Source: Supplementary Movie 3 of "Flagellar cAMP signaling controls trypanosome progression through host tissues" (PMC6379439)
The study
The authors work with Trypanosoma brucei, a single-celled flagellated parasite carried by tsetse flies. They delete the gene for the flagellar phosphodiesterase PDEB1 in early procyclic (insect-stage) cells and test how this affects growth, movement and infection of flies.

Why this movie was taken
It belongs to a set of three high-speed compilations comparing wild type (Movie 1), PDEB1 knockout (Movie 2) and trypanin knockout, TPN KO (Movie 3, this file), a comparison strain made in the same background. Live, unlabelled cells are in liquid in a chamber between two coverslips, seen by phase contrast (x10 objective with x2 magnification); there is no fluorescent marker. Five representative videos are joined one after another, so the field and cells change at each join; the opening clip is labelled "tpn2.avi". Recorded at 496 frames per second (about 2 ms per frame) and played at 30, about 16 times slower than life. The file contains many repeated frames. No clock or scale bar is visible in the frames supplied.

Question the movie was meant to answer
How do the flagellum and cell body move in trypanosomes lacking trypanin?

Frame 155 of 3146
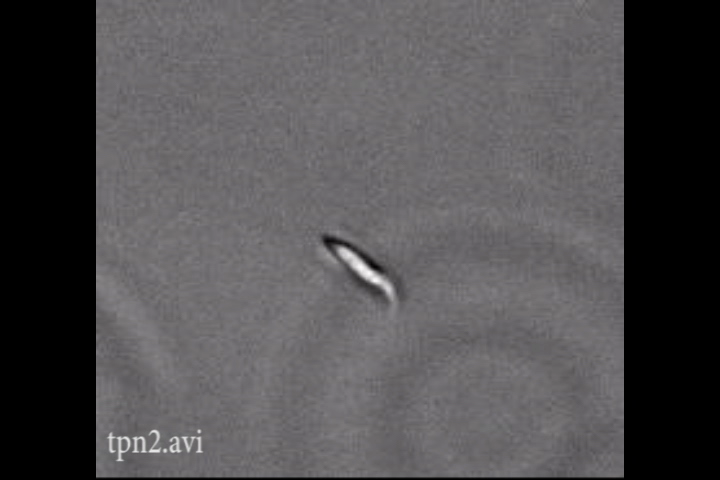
A procyclic trypanosome is a spindle-shaped cell held stiff by a cage of microtubules beneath its membrane. Its single flagellum leaves a pocket near the posterior end, runs attached along the body, and extends a little beyond the anterior tip. Inside the flagellum, dyneins slide the axonemal microtubules, with the paraflagellar rod alongside; because the flagellum is fastened to the body, each bend also twists and flexes the cell. In wild-type cells, waves normally start at the flagellar tip and travel to the base, pulling the cell forward with the flagellum leading, while occasional base-to-tip beats reorient it.

Trypanin belongs to the nexin-dynein regulatory complex, which links neighbouring doublets and helps coordinate dynein activity. In earlier work, losing it left flagella beating but cells tumbling with little net progress. This clip therefore tests whether motion persists without its direction.

Here a lone knockout cell has kept its slender shape, with a thick, nearly straight body narrowing at one end into a hooked, fading extension, probably the anterior end and flagellar tip. That hook fits a bend caught mid-beat, but a single frame cannot show whether it is travelling, or which way. The flagellum along the body is unresolved.

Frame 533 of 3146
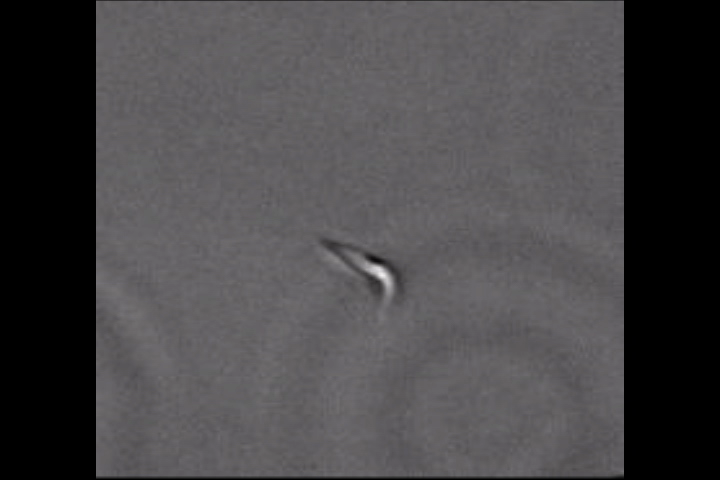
The trypanin-null flagellum is still actively bending the cell, but this work produces almost no travel. Bends start as a hook at the flagellar tip, reach the front of the body, and broaden into an arch of the body. The posterior tip stays almost where it was throughout. The larger bends reach into the tapering cell body, as expected if the attached flagellum passes its force to the flexible microtubule cage. This supports the earlier reading of the hook as a bend caught mid-beat.

The body bends all fold toward the same side, although the very tip twice flicks the other way while the body is arched. Dyneins on both sides of the axoneme can therefore probably act near the tip, while the reverse bends fade before they turn the body, as weakened doublet coordination would predict.

In the clearest sequences a hook takes at most about 50 to 90 milliseconds to become a body arch, and the order is tip to base, as in wild-type forward beating. The interval lasts at most about 0.8 seconds of real time, so little progress is suggestive rather than conclusive, and a posterior end stuck to the glass would look similar.

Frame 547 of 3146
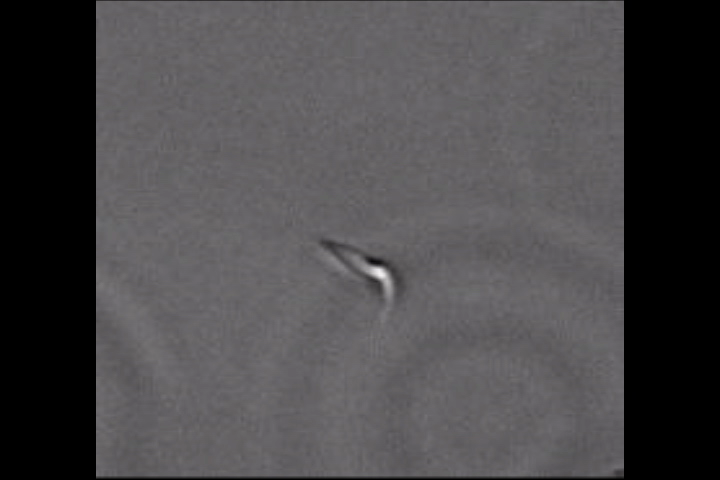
The knockout cell is holding its anterior bend and reshaping it only slightly. The posterior tip and thick body stay put, while the curve where the body narrows becomes a little sharper and the thin part beyond it looks slightly longer and straighter, curling inward only near its end. The change builds in the same direction through the interval, so it is probably real, though small.

A bend creeping from the flagellar tip toward the base would produce this, lengthening the segment beyond it. So would local tightening of a stationary bend, or the tip tilting into the focal plane, so wave direction remains open.

The interval covers at most about 28 milliseconds, less if frames are repeated. Wild-type procyclic flagella are reported to beat at very roughly 20 per second, making this at most about half a normal cycle. So little change hints at a slow or stalled bend, but the uncertain timing prevents a firm conclusion.

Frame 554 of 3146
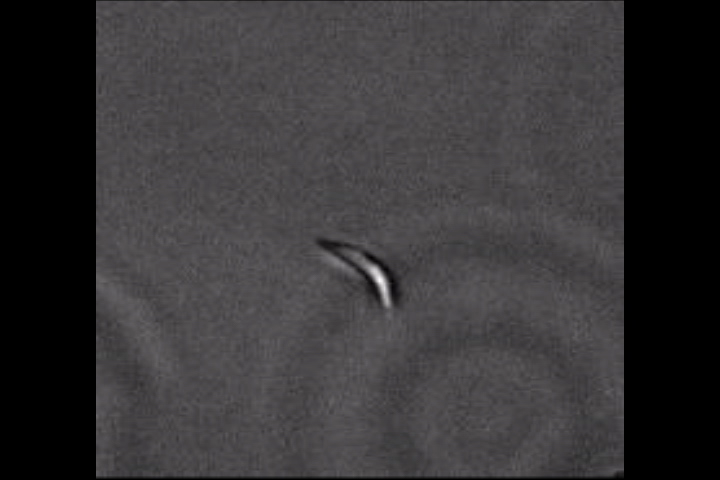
The trypanin-null cell is relaxing its sharp anterior bend into a broad arc that now takes in much of the body. The kink where the body narrows has opened, and the thick part, nearly straight before, curves smoothly toward the anterior end. The posterior tip has barely shifted, so the cell has changed shape without visible travel.

The attached flagellum is probably redistributing its bend along the microtubule cage. This could be a bend moving from the tip toward the base and spreading out, or dynein force fading so that the elastic body springs partly open. A roll of the cell could also look like this. The curvature is still toward the same side, with no opposing bend visible.

This took at most about 14 milliseconds, which weakens my earlier hint of a stalled bend. The field has flickered in brightness throughout this clip, so its darkening here does not imply a time skip, but the apparently shorter flagellar tip may simply be fainter.

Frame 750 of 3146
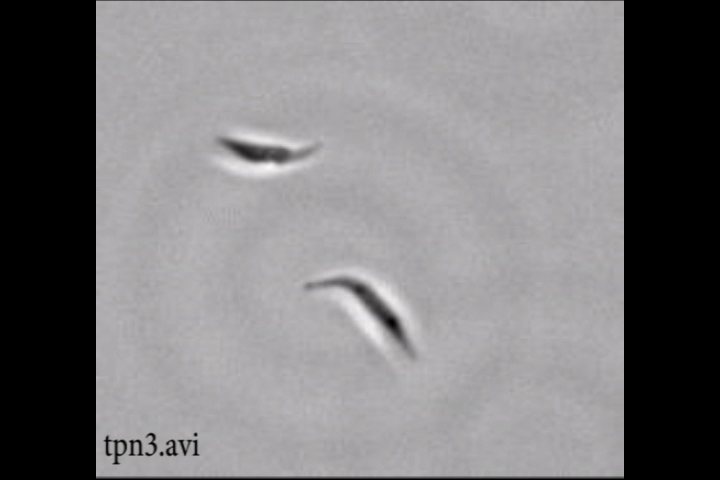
The first trypanin-null cell keeps beating without travelling. Its anterior part alternates between nearly straight and sharply bent while the posterior tip hardly shifts, over at most about 0.4 seconds before this clip ends. Net propulsion is still minimal, though attachment of the posterior end to the glass remains possible.

The flagellar tip again makes opposing bends: in two spells it flicks outward while the body is bent the other way, and later it hooks back toward the body's concave side. In the second spell the outward bend slides off the tip and along the free end before the tip hooks back, again in tip-to-base order, yet the main body bend keeps its side. Dyneins on opposite sides of the axoneme can probably still alternate near the tip, with the reverse bends fading before they turn the body.

The two slender, curved cells now present belong to a new clip, tpn3. Both taper into a thin, bent end, probably anterior, but their motion cannot be judged yet.

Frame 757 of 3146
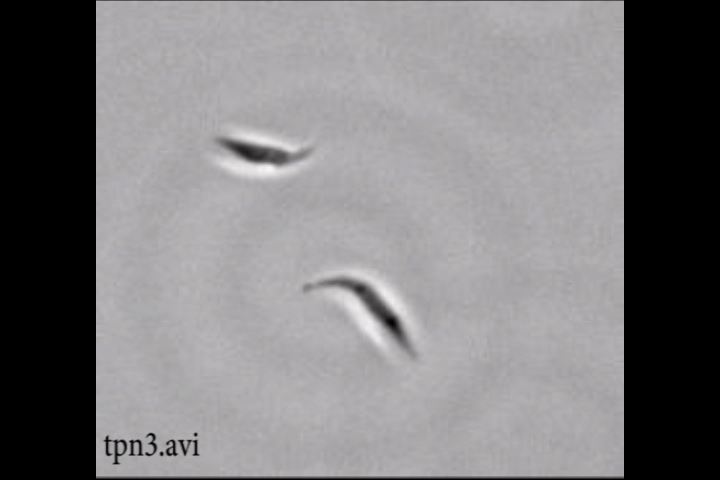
Both trypanin-null cells are still bending their anterior ends, each at its own pace, and neither is travelling. In the upper cell the bend where the body narrows is sharpening: the front of the body dips slightly toward the outside of the curve, and the thin extension beyond it sits at a steeper angle and looks shorter. The lower cell keeps its broad arch and only bows its flagellar end slightly further toward the concave side. Both posterior ends stay nearly in place.

In the upper cell, dyneins are probably deepening a bend near the front of the attached flagellum, and the body's dip would be the viscous counter-movement expected of a free cell. The extension could also look shorter because it is tilting out of focus or the cell is rolling.

At most about 14 milliseconds passed, a fraction of a normal beat, so neither wave direction nor failed propulsion can be judged here.

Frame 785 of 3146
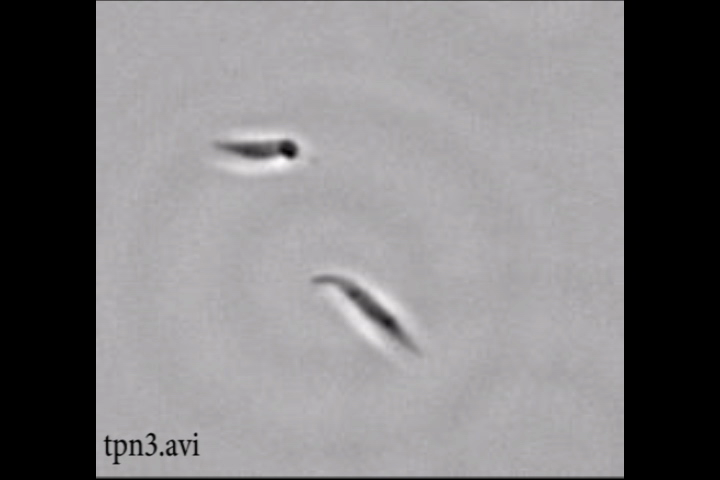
Both trypanin-null cells keep bending without travelling, and the upper one now bends out of the plane of view. Its anterior extension steepens and fades while the front of its body turns into a dense, rounded knob, as expected if that end is turning toward or away from the viewer and is seen nearly end-on. This favours the tilting I offered earlier as an alternative to simple in-plane bend sharpening. The body swings back from its dip, and a faint speck now ahead of it may be the out-of-focus flagellar tip. The attached flagellum probably twists the cell as well as flexing it; a passive roll could contribute.

The lower cell straightens its body, leaving a shorter hook at the flagellar end. Its bend may be moving from base to tip, or the body may be relaxing elastically while the tip tilts.

At most 56 milliseconds passed, about one wild-type beat, so minimal progress here remains weak evidence.

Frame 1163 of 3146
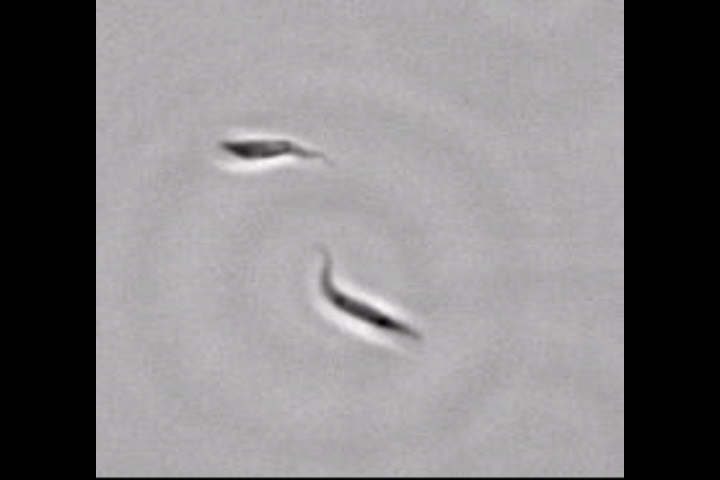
The lower trypanin-null cell reverses its bend along much of its length, yet neither cell travels appreciably. The reversal takes many beats. While the body still arches the original way, the flagellar tip repeatedly hooks to the opposite side, making an S; then two clear bends run from the tip into the front of the body, each within at most about 50 milliseconds; after the second, the front of the cell is left curved the opposite way. Curvature peaks later at each point nearer the posterior end, so these are tip-to-base waves, with the attached flagellum carrying them into the body. The S shape argues against simple rolling. My suggestion that reverse bends fade before reaching the body does not hold for this cell.

The upper cell unfolds its anterior extension, curls it into a dense end again, then re-extends it and bends it to the other side, so its knob was a reversible posture.

The interval lasts at most about 0.76 seconds. The large bends recur about eight times a second at least, with smaller tip hooks between them. Ordered waves with so little progress mean that dyneins work and waves can start at the right end, but that too few large bends run through the cell; adhesion remains possible.

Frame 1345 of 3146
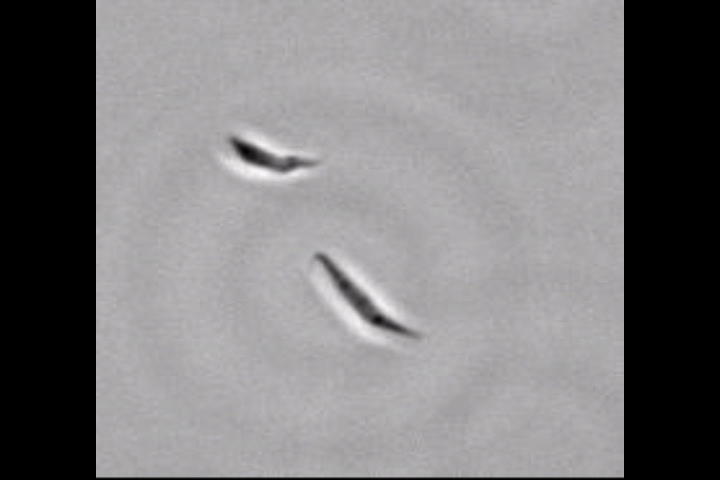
Both trypanin-null cells keep making alternating bends, but these rock the cells rather than carry them forward. In the lower cell, the strong bend at the front of the body opens and travels backward to the dense spot toward the posterior end in at most about 70 milliseconds. The front then arches again, and the flagellar tip hooks the opposite way as the front of the body straightens. Followed closely, the bend does move from tip to base, so the axoneme can still start waves at its tip and pass them into the body. The body rocks only about four or five times a second, though, and one side dominates. The posterior curve persists, perhaps because the bend stalls there or the body is slow to recoil.

The upper cell's front switches between curled and extended while its body tilts and bows the other way; its posterior end shifts only slightly. That end is therefore not rigidly fixed, though loose adhesion remains possible.

The interval covers at most about 0.37 seconds, so the slow rocking is seen through fewer than two full cycles and its rate is rough.

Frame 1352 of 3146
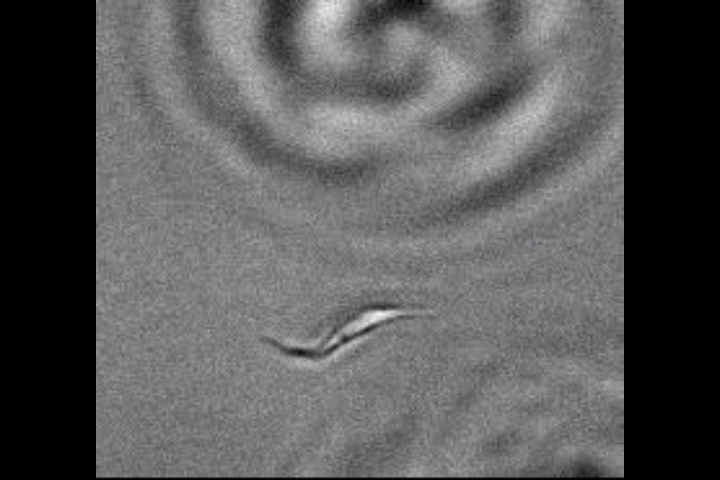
The movie has moved to a new clip, so the change of cell, posture and position is not something the earlier pair did. The trypanin-null cell now in view holds two opposing bends at once: a sharp one where one thin end meets the rest of the cell, and a gentler reverse one across the thicker body. This S shape suggests that dyneins can bend different stretches of the axoneme in opposite directions, with the attached flagellum passing both curves to the body. It fits the alternating bends seen in the previous clip, but a single posture cannot show whether they travel or stall.

Both ends taper. The thin end beyond the sharp bend is probably the anterior flagellar end, because the strongest bend lies there, and the faint, straight, drawn-out extension beyond the thick body is probably the posterior taper. A dark line along the body could be the attached flagellum, but the bright body suggests slight defocus or tilt, which could create such an edge. Propulsion in this cell cannot be judged yet.

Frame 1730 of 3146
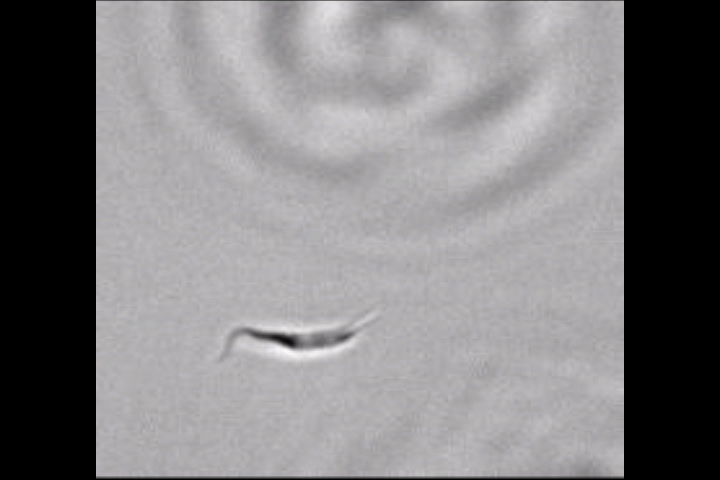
This trypanin-null cell is beating and, unlike the earlier ones, moving forward. It advances by about a third of a cell length in at most 0.76 seconds, but not steadily: after a small early shift it hardly moves, then makes most of its progress in one burst of at most about 0.25 seconds, and has already slowed again before the interval ends. The out-of-focus rings around it stay put, so stage drift cannot explain the motion, though local flow might help.

The leading end does the bending, hooking at its tip, folding with the front of the body into a deep V during the burst, nearly straightening, and hooking to the opposite side. The trailing taper only follows, which confirms that the flagellar end leads.

Bends appear later at each point farther from the tip, so tip-to-base waves are pulling the cell along. One cycle takes roughly 18 frames, at most about 36 milliseconds, faster than the 15 to 20 beats a second reported for wild type (PMC6737910), although with about three views per cycle the rate is approximate. The body's shifting bright and dense edges suggest it also rolls or tilts. Trypanin loss evidently does not abolish short forward runs.

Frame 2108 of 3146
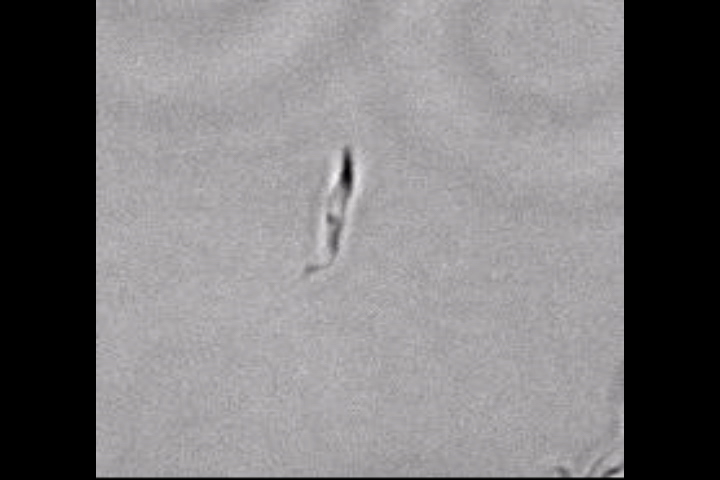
The running tpn4 cell keeps bending but no longer makes clear headway: in at most about 0.44 seconds before its clip ends, its middle creeps less than a tenth of a cell length forward, while neither end clearly advances. The pause that began before this interval therefore continues. The flagellar tip repeatedly draws into a dense point, probably turning partly end-on, and beats quickly from side to side, but by the end this beating is confined to the front third. Behind it, two opposing curves stand almost still in the body, giving the S. Dyneins are evidently still bending the flagellum, but waves that die out before the body probably yield little thrust.

The movie then changes to another cell, tpn5. Its thin, presumably anterior, extension is hooked at the tip; the front of the body kinks toward the same side several times, then straightens while the tip folds sharply sideways. The front of the body had been a compact dense knob and now looks longer and paler, suggesting that the attached flagellum untwists or rolls it. Its posterior tip shifts slightly as the body pivots, so this may be rocking rather than swimming. No bend can be followed along this cell's body, so wave direction is not established here.

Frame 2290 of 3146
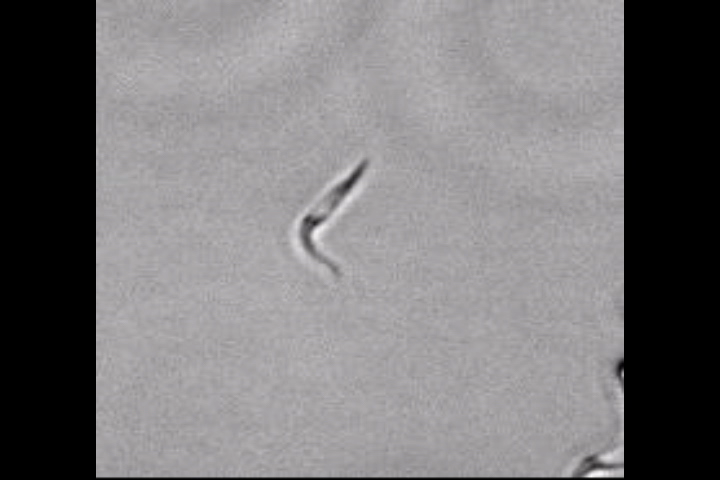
The tpn5 cell is beating in place, returning again and again almost to where it started, which supports my earlier reading of rocking rather than swimming. Its flagellar tip folds sideways, comes into line with the body and fades while the body kinks, then folds again into nearly the same posture at most about 0.14 seconds later. It then refolds at intervals of only about 25 to 40 milliseconds, so the tip can beat at least as fast as a wild-type flagellum. Both cell ends return to within a few percent of a cell length. The neighbouring cell at the edge has changed meanwhile, so these are not repeated frames.

The cell then straightens, and a larger bend follows. The front of the body kinks, and within at most about 60 milliseconds the flagellar half sweeps across to the opposite side, leaving the cell folded in a deep V. Dyneins can therefore bend this axoneme strongly both ways, and the attached flagellum deforms the body with it. The posterior end swings too, probably as viscous recoil, which argues against firm adhesion. The kink at the front of the body is already there as the flagellar half sweeps, so this bend need not have started at the tip, and its direction of travel remains open.

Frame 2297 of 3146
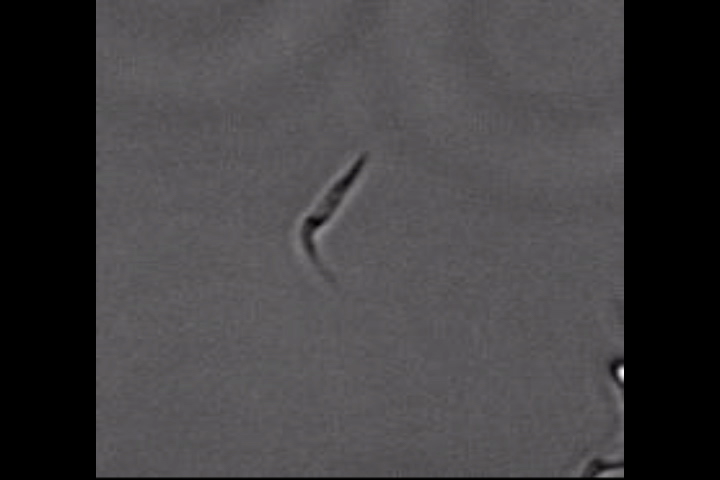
The trypanin-null cell is starting to open its deep V. Both arms swing outward by a few degrees, the flagellar half straightens and its small hook at the tip disappears, while the sharp bend at the front of the body stays in place. The two arms moving apart around a nearly stationary bend is what a free cell should do, because viscous drag makes each half counter the other. This adds to the evidence against firm adhesion, and shape change again brings little travel.

Dyneins may be releasing the bend so that the elastic microtubule cage springs back, or the next reverse bend may be starting near the tip. The thinner, fainter tip could also be tilting out of focus. No bend has visibly moved along the body, so wave direction stays open.

At most 14 milliseconds passed if the footage is continuous, but the field darkened abruptly, so a time skip is possible. The neighbouring cell also shifts slightly at the edge.

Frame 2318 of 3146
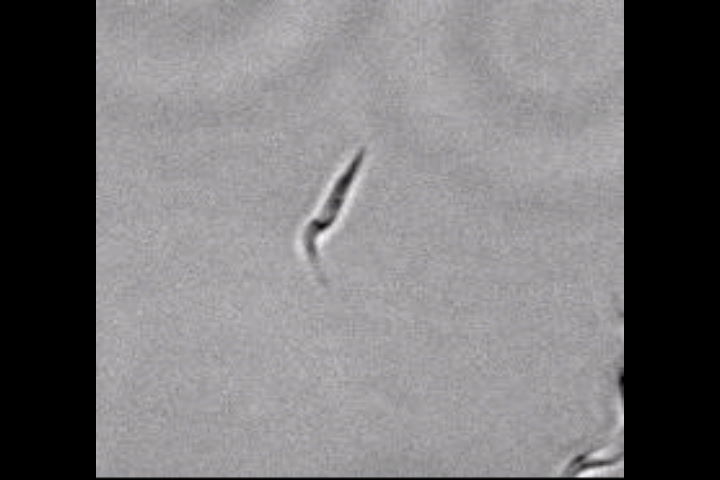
The trypanin-null cell keeps opening its V, without reversing it or swimming. The posterior half of the body and the flagellar half each swing outward by roughly ten degrees, mostly early in the interval, while the bend between them shifts little, so the straightening still looks like viscous counter-rotation of a free cell.

The opening is uneven. The main bend tightens into a short jog, and the front of the body just behind it now curves slightly the other way. Dyneins may be forming a small opposing bend there, or the body may be rolling so that the attached flagellum crosses its edge. The thinner, fainter flagellar end fits tilting out of focus.

This took at most about 42 milliseconds, nearly one wild-type beat at the rate quoted earlier, so the bend is probably lingering. The field brightens again with almost no posture change, making the time skip I suspected less likely. The neighbouring cell also moves, its loop sliding out of view.

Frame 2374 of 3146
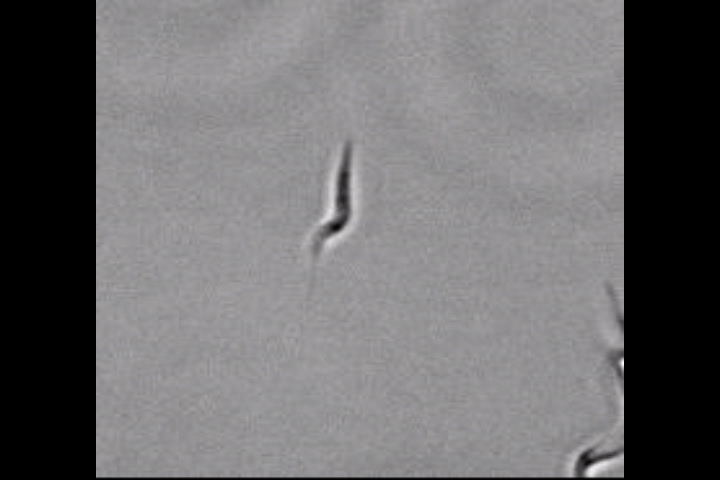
The trypanin-null cell turns its lingering V into a Z, now carrying two opposing bends without swimming. The opposing curve I suspected at the front of the body grows into a clear bend and ends slightly nearer the posterior tip. The old bend ahead of it opens until the body and flagellar end run almost parallel. This strengthens the case for dyneins actively forming a reverse bend, and its small backward shift weakly fits a tip-to-base wave, although the slimmer, darker body suggests some rolling too.

The change is not smooth. Body and flagellar end swing, partly return, then swing so far that the old bend disappears: for at most about 25 milliseconds the whole cell is one curve folded opposite to the V, with its tip hooked, before the Z returns. The flagellar half is therefore beating through large angles, while the new bend at the front of the body stays on the same side and almost in the same place.

Over at most about 113 milliseconds, some two wild-type beats, the posterior tip moves mainly sideways, so the beating mostly pivots the cell. The neighbour also keeps bending.

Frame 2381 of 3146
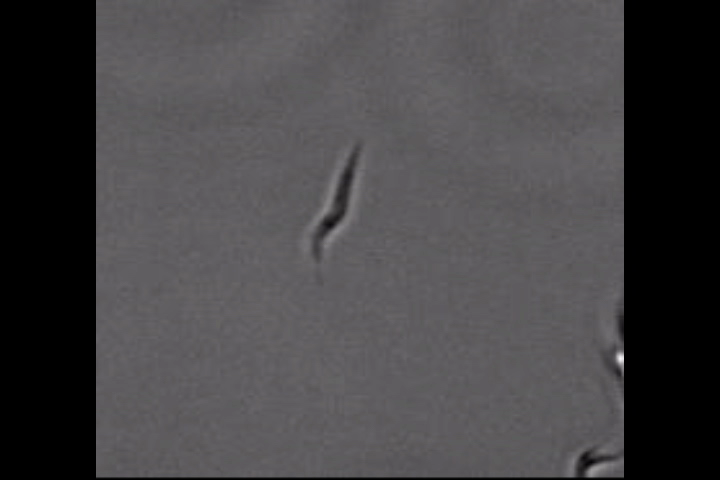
The trypanin-null cell is relaxing the opposing bend at the front of its body while deepening the older bend nearer the flagellar tip. The body and flagellar end, nearly parallel before, swing roughly ten degrees in opposite directions, as expected from viscous balance in a free cell. The posterior tip moves sideways and the bends barely shift, so this is again pivoting rather than swimming.

The opposing bend opens almost in place instead of moving toward the posterior end. This weakens my earlier hint of a tip-to-base wave: dynein force may be fading there so that the microtubule cage recoils, while dyneins nearer the tip act again. A roll could also flatten the bend in projection, and the shorter, fainter flagellar end fits tilting out of focus.

At most about 14 milliseconds passed if the footage is continuous, although the field darkened abruptly again. The neighbour also pulls its thin end out of view at the edge, so it remains active.

